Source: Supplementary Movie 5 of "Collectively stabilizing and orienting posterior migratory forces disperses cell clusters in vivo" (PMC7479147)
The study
The authors use two-photon imaging of living Drosophila embryos to study how cells separate from a cluster that lacks apical-basal polarity. The cells are primordial germ cells (PGCs), a group of about 30-40 that lies inside the embryo surrounded by the endoderm. They compare wild type with mutants for Tre1, a G protein-coupled receptor.

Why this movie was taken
It is part of the basic description of PGC migration, filmed after the endoderm has begun its programmed epithelial-to-mesenchymal transition. Left panel: wild type; right panel: tre1 mutant. Lifeact-tdTomato, driven in PGCs by the nanos promoter, reports F-actin (red to yellow pseudocolor, brighter meaning more signal). H2B-GFP (cyan) marks nuclei; PGCs were identified by Lifeact signal and larger nuclei. White squares mark tracked nuclei; lines are their tracks, coloured cyan (early) to green (late). Frames are maximum intensity projections, so depth is flattened. The clock runs from 0 to 20 min over 11 frames, about 2 min apart. No scale bar is visible in the frames seen.

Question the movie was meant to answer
How do PGCs move over this period, and do their speed, path shape and position differ between the two genotypes?

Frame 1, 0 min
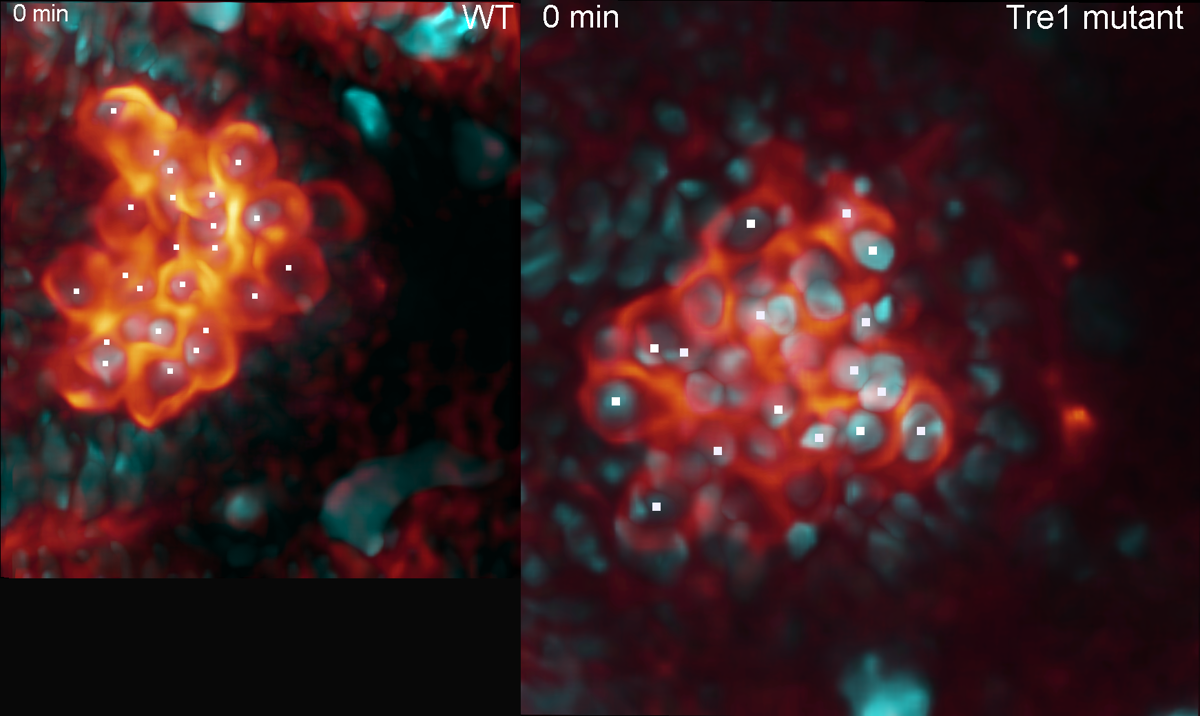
The primordial germ cells (PGCs) sit as a cluster inside the endoderm, the future midgut, and must separate, cross it and travel on toward the mesoderm where the gonads form. They are not epithelial: without an apical-basal axis, each cell has to polarise its own actomyosin cortex to let go of its neighbours and move. Earlier work shows that the receptor Tre1 helps organise this polarity and that PGCs lacking it mostly stay in the gut. The endoderm's own epithelial-to-mesenchymal transition loosens the barrier, so the movie can ask whether mutant PGCs are immobile or can move but fail to disperse and exit.

At the start, both genotypes are still clustered. Wild-type PGCs are rounded, with F-actin lining each cortex and strongest where cells abut, although overlap in the projection adds to that signal. Several outer cells bulge outward and one barely touches the group, so separation may be beginning. Mutant PGCs are also rounded and packed together, their large nuclei ringed by smaller ones that are probably endodermal. Brighter F-actin along some outer edges of wild-type cells could mark a leading or trailing side, but one frame cannot show direction, and the tracks have no length yet to report speed.

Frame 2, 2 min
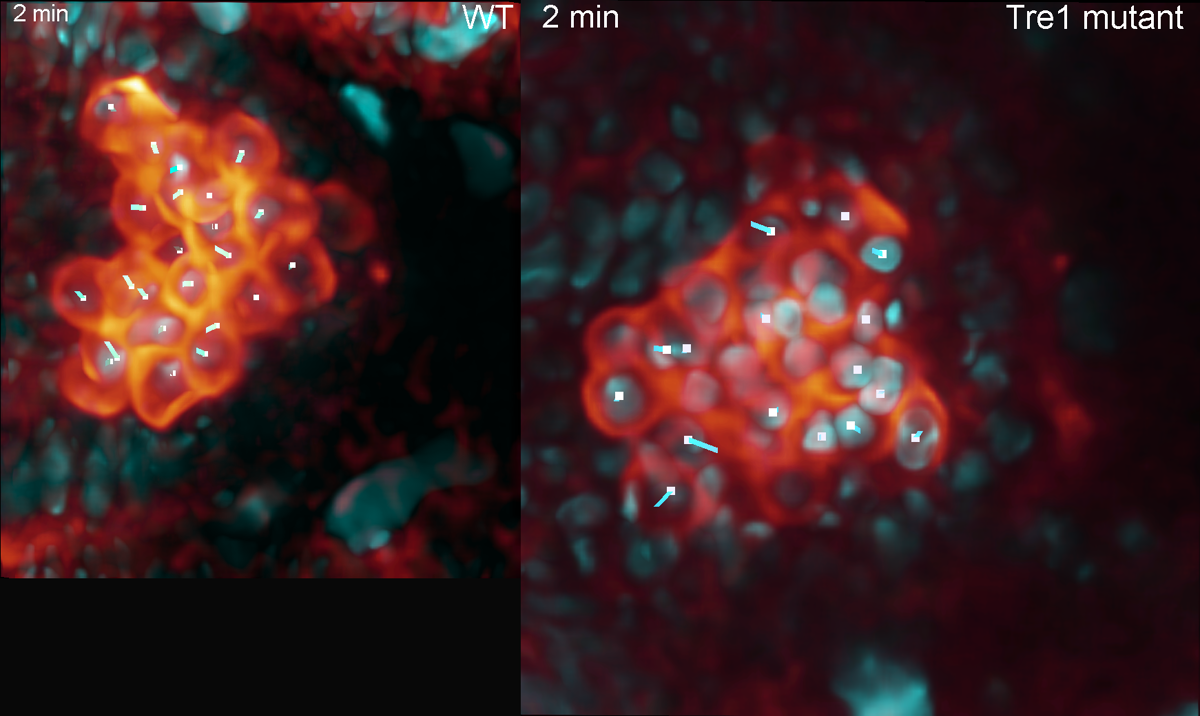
PGCs of both genotypes are already moving, so loss of Tre1 has not frozen them. The first track segments are short, mostly well under a cell diameter, and point in differing directions, which suggests individual cells shifting against their neighbours. In the wild type many nuclei lean the same way, so some of that displacement may be tissue drift; the barely attached outer cell edges farther out but has not clearly left.

In the mutant, the longest steps belong to a few peripheral cells. Two move inward from opposite margins, while a third slides along or slightly out of the edge. These conflicting directions cannot come from drift alone. Interior nuclei hardly move, perhaps because neighbours confine them. One mutant edge cell has a brighter, tapered outer F-actin border, so its cortex can become asymmetric, though its nucleus barely moves. Probably Tre1 is not required for actomyosin-driven motility itself, but one interval cannot rank speeds or show whether movement persists.

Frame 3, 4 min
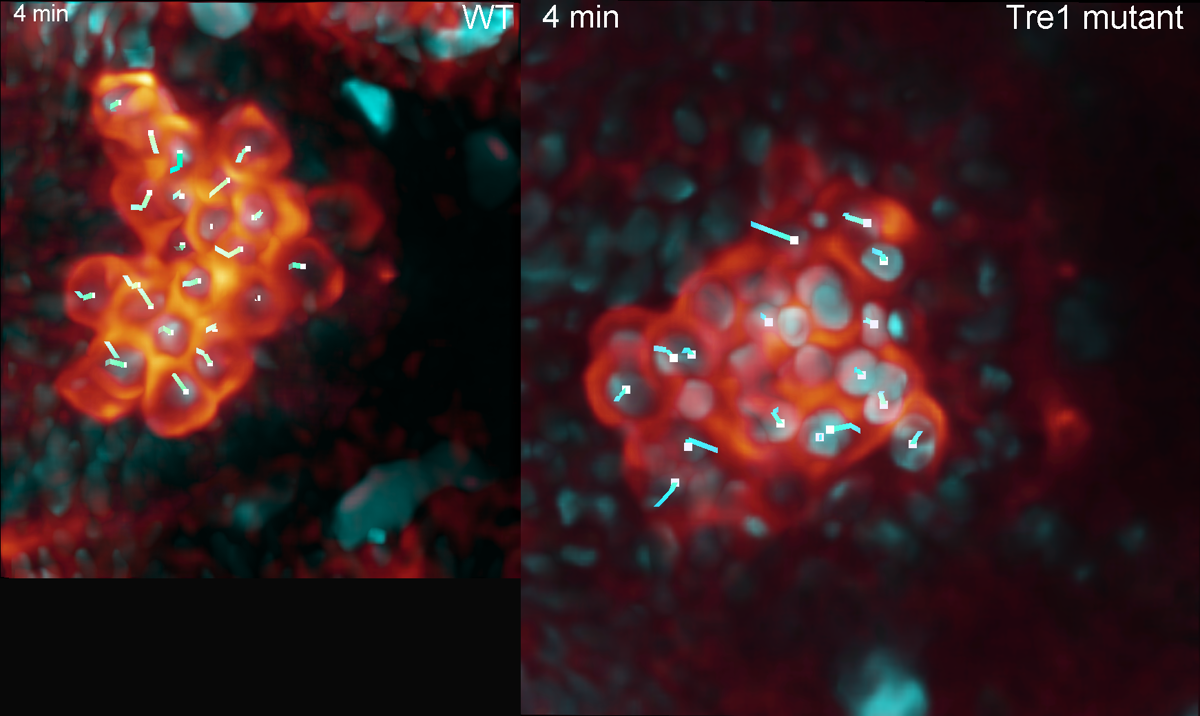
Wild-type PGCs are beginning to loosen their cluster by moving in different directions. Nuclei near the top move outward, the lowest one shifts down and the right-hand one moves away from the centre, so shared drift cannot explain the pattern, although several left-hand nuclei still move inward. Clefts widen between the upper cells and along the left flank, where contacts are probably being remodelled or peeled apart. Two outer cells taper outward, consistent with cortical polarisation, but no tracked cell has clearly left the group.

In the mutant, one upper edge cell keeps its heading through a second interval, so some persistence survives without Tre1. Its neighbour moves toward a patch of strong F-actin at the outer margin; that patch could be a protrusion or overlapping cortex. Other edge cells slow or stall, and most interior nuclei only jog locally. The cluster stays compact, suggesting movement is not yet becoming dispersal.

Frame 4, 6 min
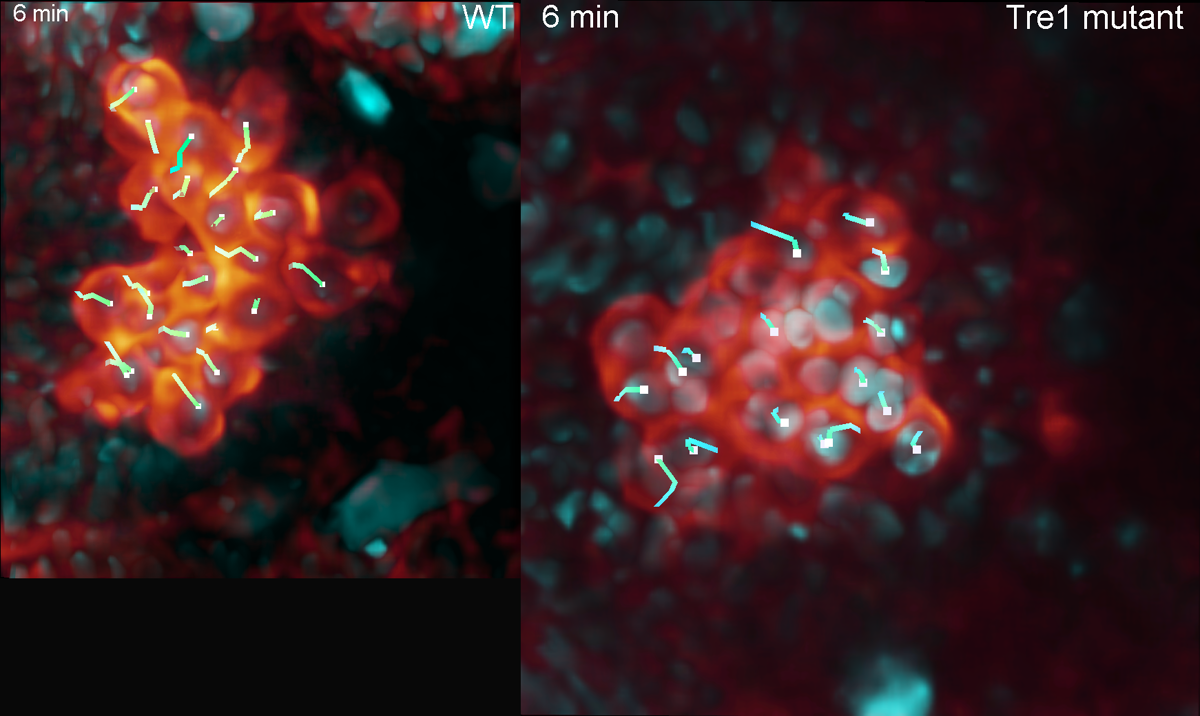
Wild-type PGCs are now dispersing more persistently, and one at the upper edge begins to pull away. Its body elongates outward, its nucleus steps the same way, and F-actin is brightest at the base still touching the cluster. That fits a contractile rear, as in migrating PGCs whose cortical actin flows backward toward a contractile rear (PMC9473612), though overlap with the neighbour could brighten it too. The lowest cell holds its downward heading and the right-hand one makes one of its longest steps yet. Many nuclei also shift toward that side, including left-flank cells moving inward. Large nuclei outside the group barely move sideways, so this is not drift of the whole image, but endoderm flow could contribute. The barely attached cell has moved farther out, with a dark gap between it and its inner neighbour.

Mutant PGCs still move, but turn or stall. The upper edge cell that had held its heading now slows and turns. A lower-left track swings sharply, but its marker appears to land on a different, elongated nucleus, so that turn is doubtful. The bright outer F-actin patch has faded as the nucleus beside it stalled, so that asymmetry was short-lived. The cluster stays compact, perhaps because polarity is poorly sustained without Tre1.

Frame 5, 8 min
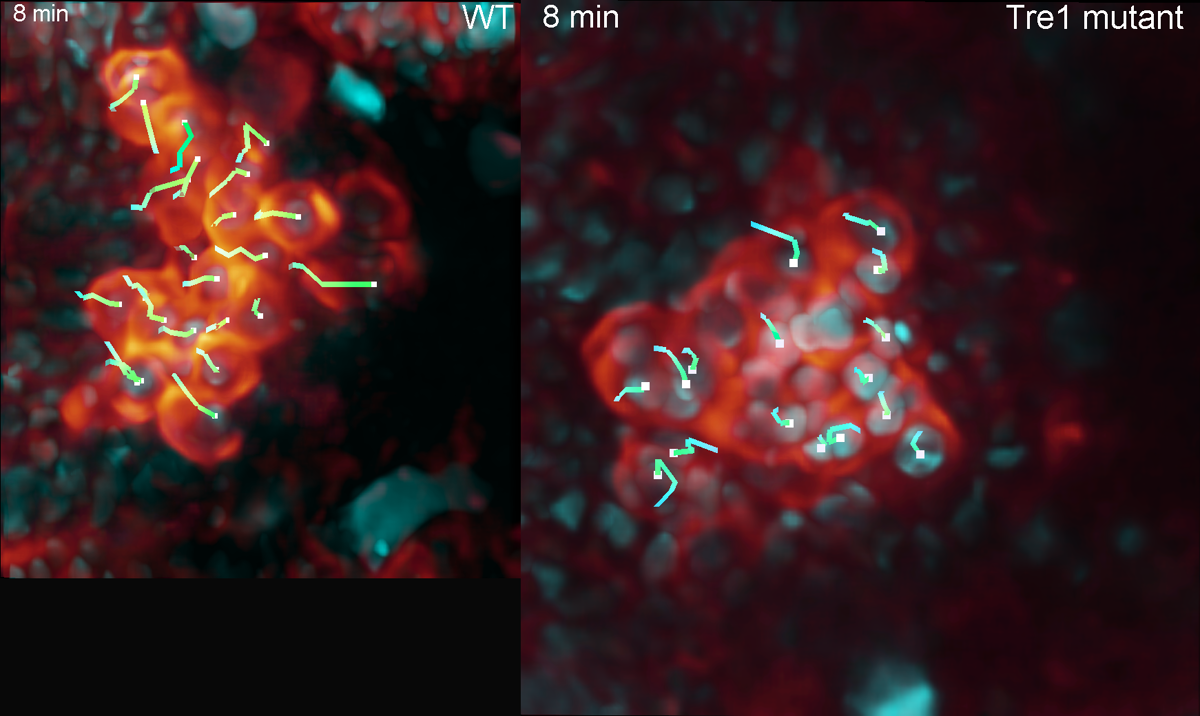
A wild-type PGC now leaves the cluster. The upper-edge cell that had elongated moves about 0.4 of a PGC diameter farther out, and its rounded, dim cortex touches the group only narrowly. A small F-actin-rich spot remains at its old contact, perhaps a tail or a neighbour's cortex. Its track seems to reverse only because the marker no longer follows this cell. On the right, the tracked outer PGC makes its longest step so far, over half a diameter, with an F-actin-rich strip behind its nucleus that could be its rear or a neighbour's edge. Its cell body is faint, so it may also be leaving the imaged depth, and its release is not certain. The inner neighbour of the barely attached cell advances behind an outer crescent of F-actin that has lasted two intervals, nearly closing the dark gap, so that gap was not a settled separation. Other upper nuclei keep moving outward.

Mutant PGCs still move, but mostly in small steps and often turn back; one lower-left nucleus doubles back while its neighbour slips outward. The left edge bulges without its nearest tracked nucleus following, and the cluster stays joined. Probably their cortical asymmetries fail to produce sustained travel.

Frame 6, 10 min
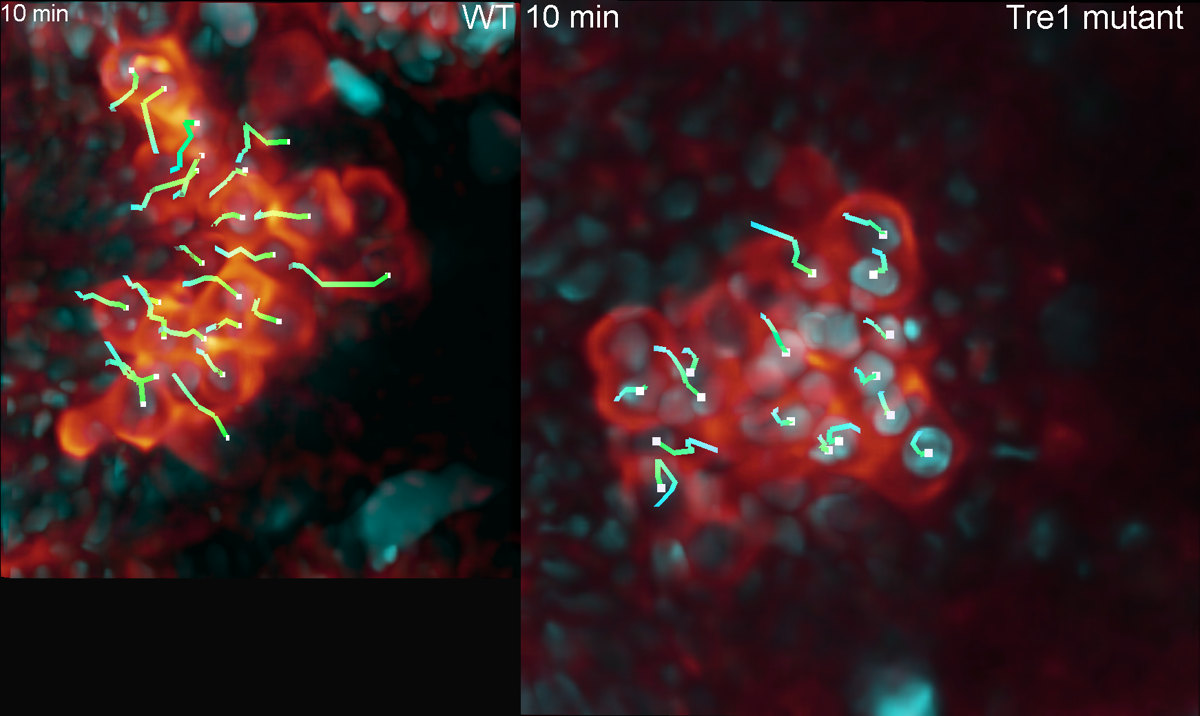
Wild-type PGCs keep separating. The upper-edge cell that pulled away moves still farther out, with dark space opening between it and the cluster, so its release now looks real, although its track no longer follows it. Two lower-left nuclei that had travelled almost together split, one heading outward and the other inward, too divergent for drift. Beside the outward one, a lobe rich in F-actin has grown and brightened at the cluster's edge. It could be a protrusion, a contractile bleb-like bulge or an adjacent untracked cell. The lowest nucleus keeps its outward heading while its cell body dims, probably changing depth. The right-hand cell slows after its long run, so movement is persistent but uneven. The F-actin crescent ahead of the barely attached cell's neighbour now lies against that cell, so contact or overlap may explain it, weakening a leading-edge reading.

In the mutant, the upper edge marker continues obliquely inward, a lower-left cell slips outward, and an untracked PGC protrudes below them while still touching its neighbours. Most steps are short and the cluster remains joined. Motility without Tre1 still yields little dispersal.

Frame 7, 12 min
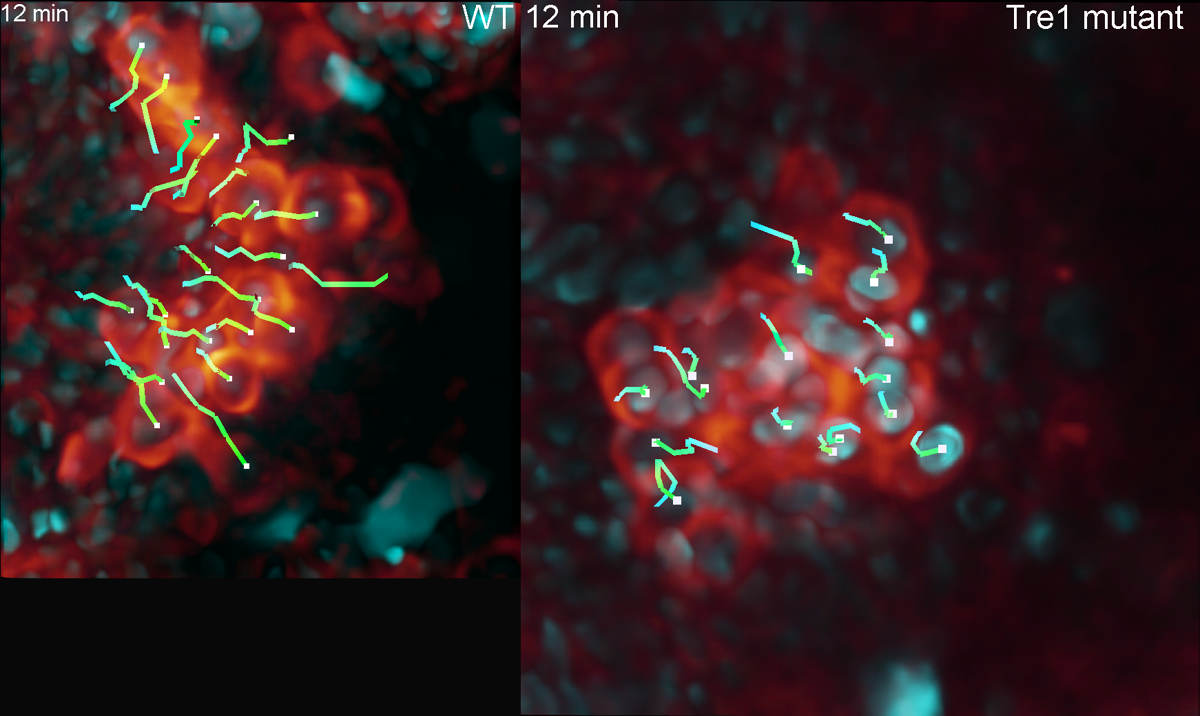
Wild-type PGCs are now coming apart into smaller groups. The released upper-edge cell sits as a separate ring well clear of its former neighbours. The cleft between the right-hand cells and the lower mass widens, exposing small nuclei, probably endodermal, while individual cortices stand out as rounder rings, consistent with cells shedding contacts. Several upper nuclei keep heading outward, and the lowest makes another long outward step with little F-actin visible around it. The right-hand cell's track has stopped gaining points, yet a dim PGC outline still lies beyond its end and meets its neighbours, so that cell is not shown to be free or lost. The lower-left cell keeps moving, but away from the F-actin-rich lobe, which dims. That lobe is therefore unlikely to be its leading protrusion and may be its rear or an adjacent cell.

In the mutant, the lower-right edge nucleus shifts outward, but the upper edge and a left-side marker backtrack. F-actin brightens between some interior neighbours, from persisting contacts or overlap, and the cluster remains joined. Mutant movement is probably limited more by poor persistence and retained contacts than by complete loss of motility; other work also describes mutant PGCs moving and turning within a cluster they cannot leave (PMC9473612).

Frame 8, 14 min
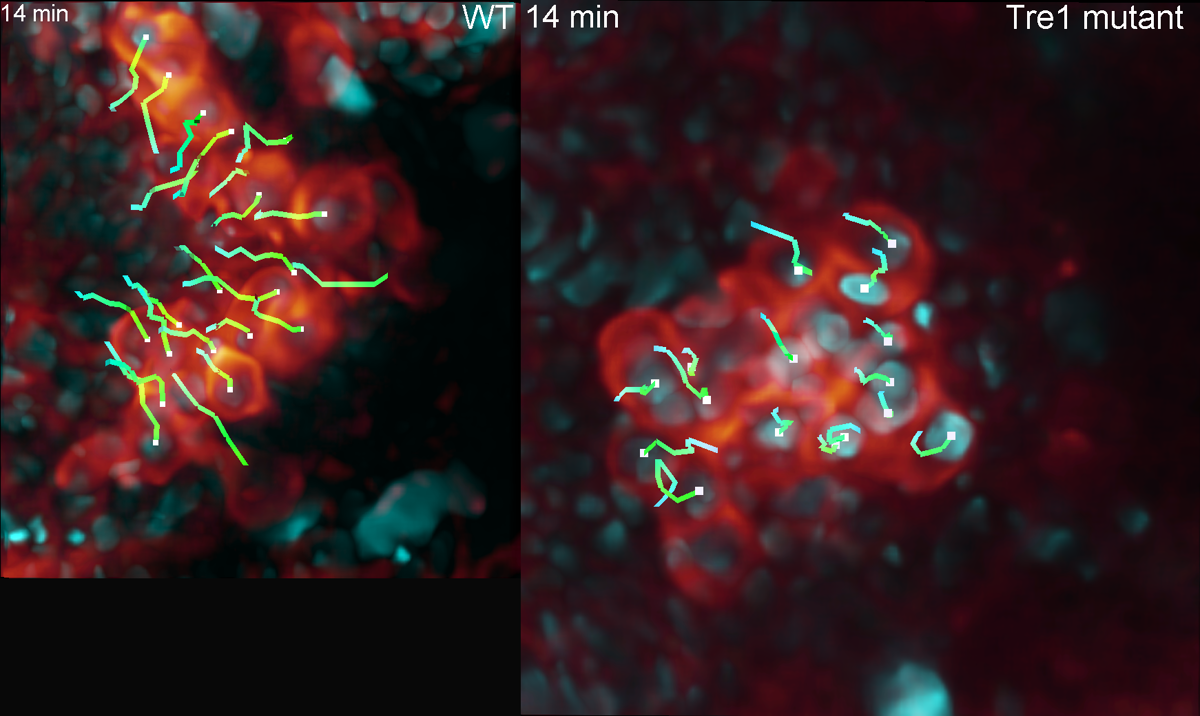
Wild-type PGCs are now separating into an upper and a lower group. Upper nuclei keep advancing outward while most lower-left ones turn downward, one with a long step that bends its path. These opposing movements widen the F-actin-poor gap and cannot be uniform drift, though tissue flow may carry the lower cells together. The lowest cell also appears free: its marker is missing here, but a rounded, dim PGC outline lies just beyond the track, separated from most of the lower group. One lower cell has become more angular, with its strongest F-actin on the inner side, opposite its nucleus's motion. That fits a contractile rear, but retained contact or overlap could also brighten it. The crescent ahead of the barely attached cell's neighbour has dimmed, further weakening its leading-edge reading.

In the mutant, the lower-right nucleus continues along an outward-curving path. The lower-left looping track turns inward, but its marker moves onto nuclei that were already lying there, so the turn may be a tracking error. Most others barely move and the cluster stays joined, again showing motility without dispersal.

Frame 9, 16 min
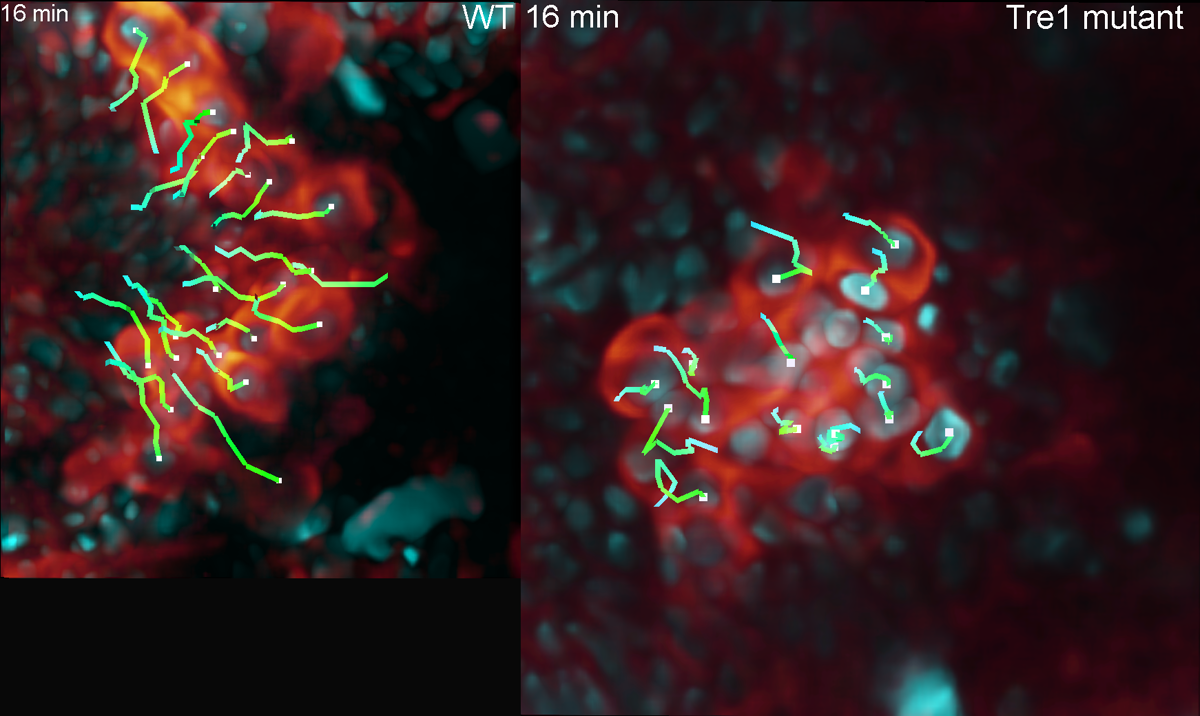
Wild-type PGCs keep spreading apart, though unevenly. The lowest nucleus is marked again and has made another long outward step, inside a dim cortex beyond the lower group. The lower-left nuclei still head mostly downward, while one right-hand nucleus advances outward and several upper nuclei stall, so drift alone cannot explain the pattern. The angular lower cell turns toward the outside, and its nucleus again moves away from its brightest F-actin. Persistence through this turn strengthens the contractile-rear reading, though retained contact there remains possible.

In the mutant, a lower-left track jumps sharply inward, but no cell makes that move. The marker lands on a neighbouring nucleus that was already there unmarked, while the original nucleus appears to stay inside its own cortex. The jump is therefore a tracking switch and says nothing about how fast cells move without Tre1. The upper edge nucleus turns back across its path, the lower-right one stalls, and most others barely shift. The cluster remains joined, consistent with motility that is not held to an outward heading.

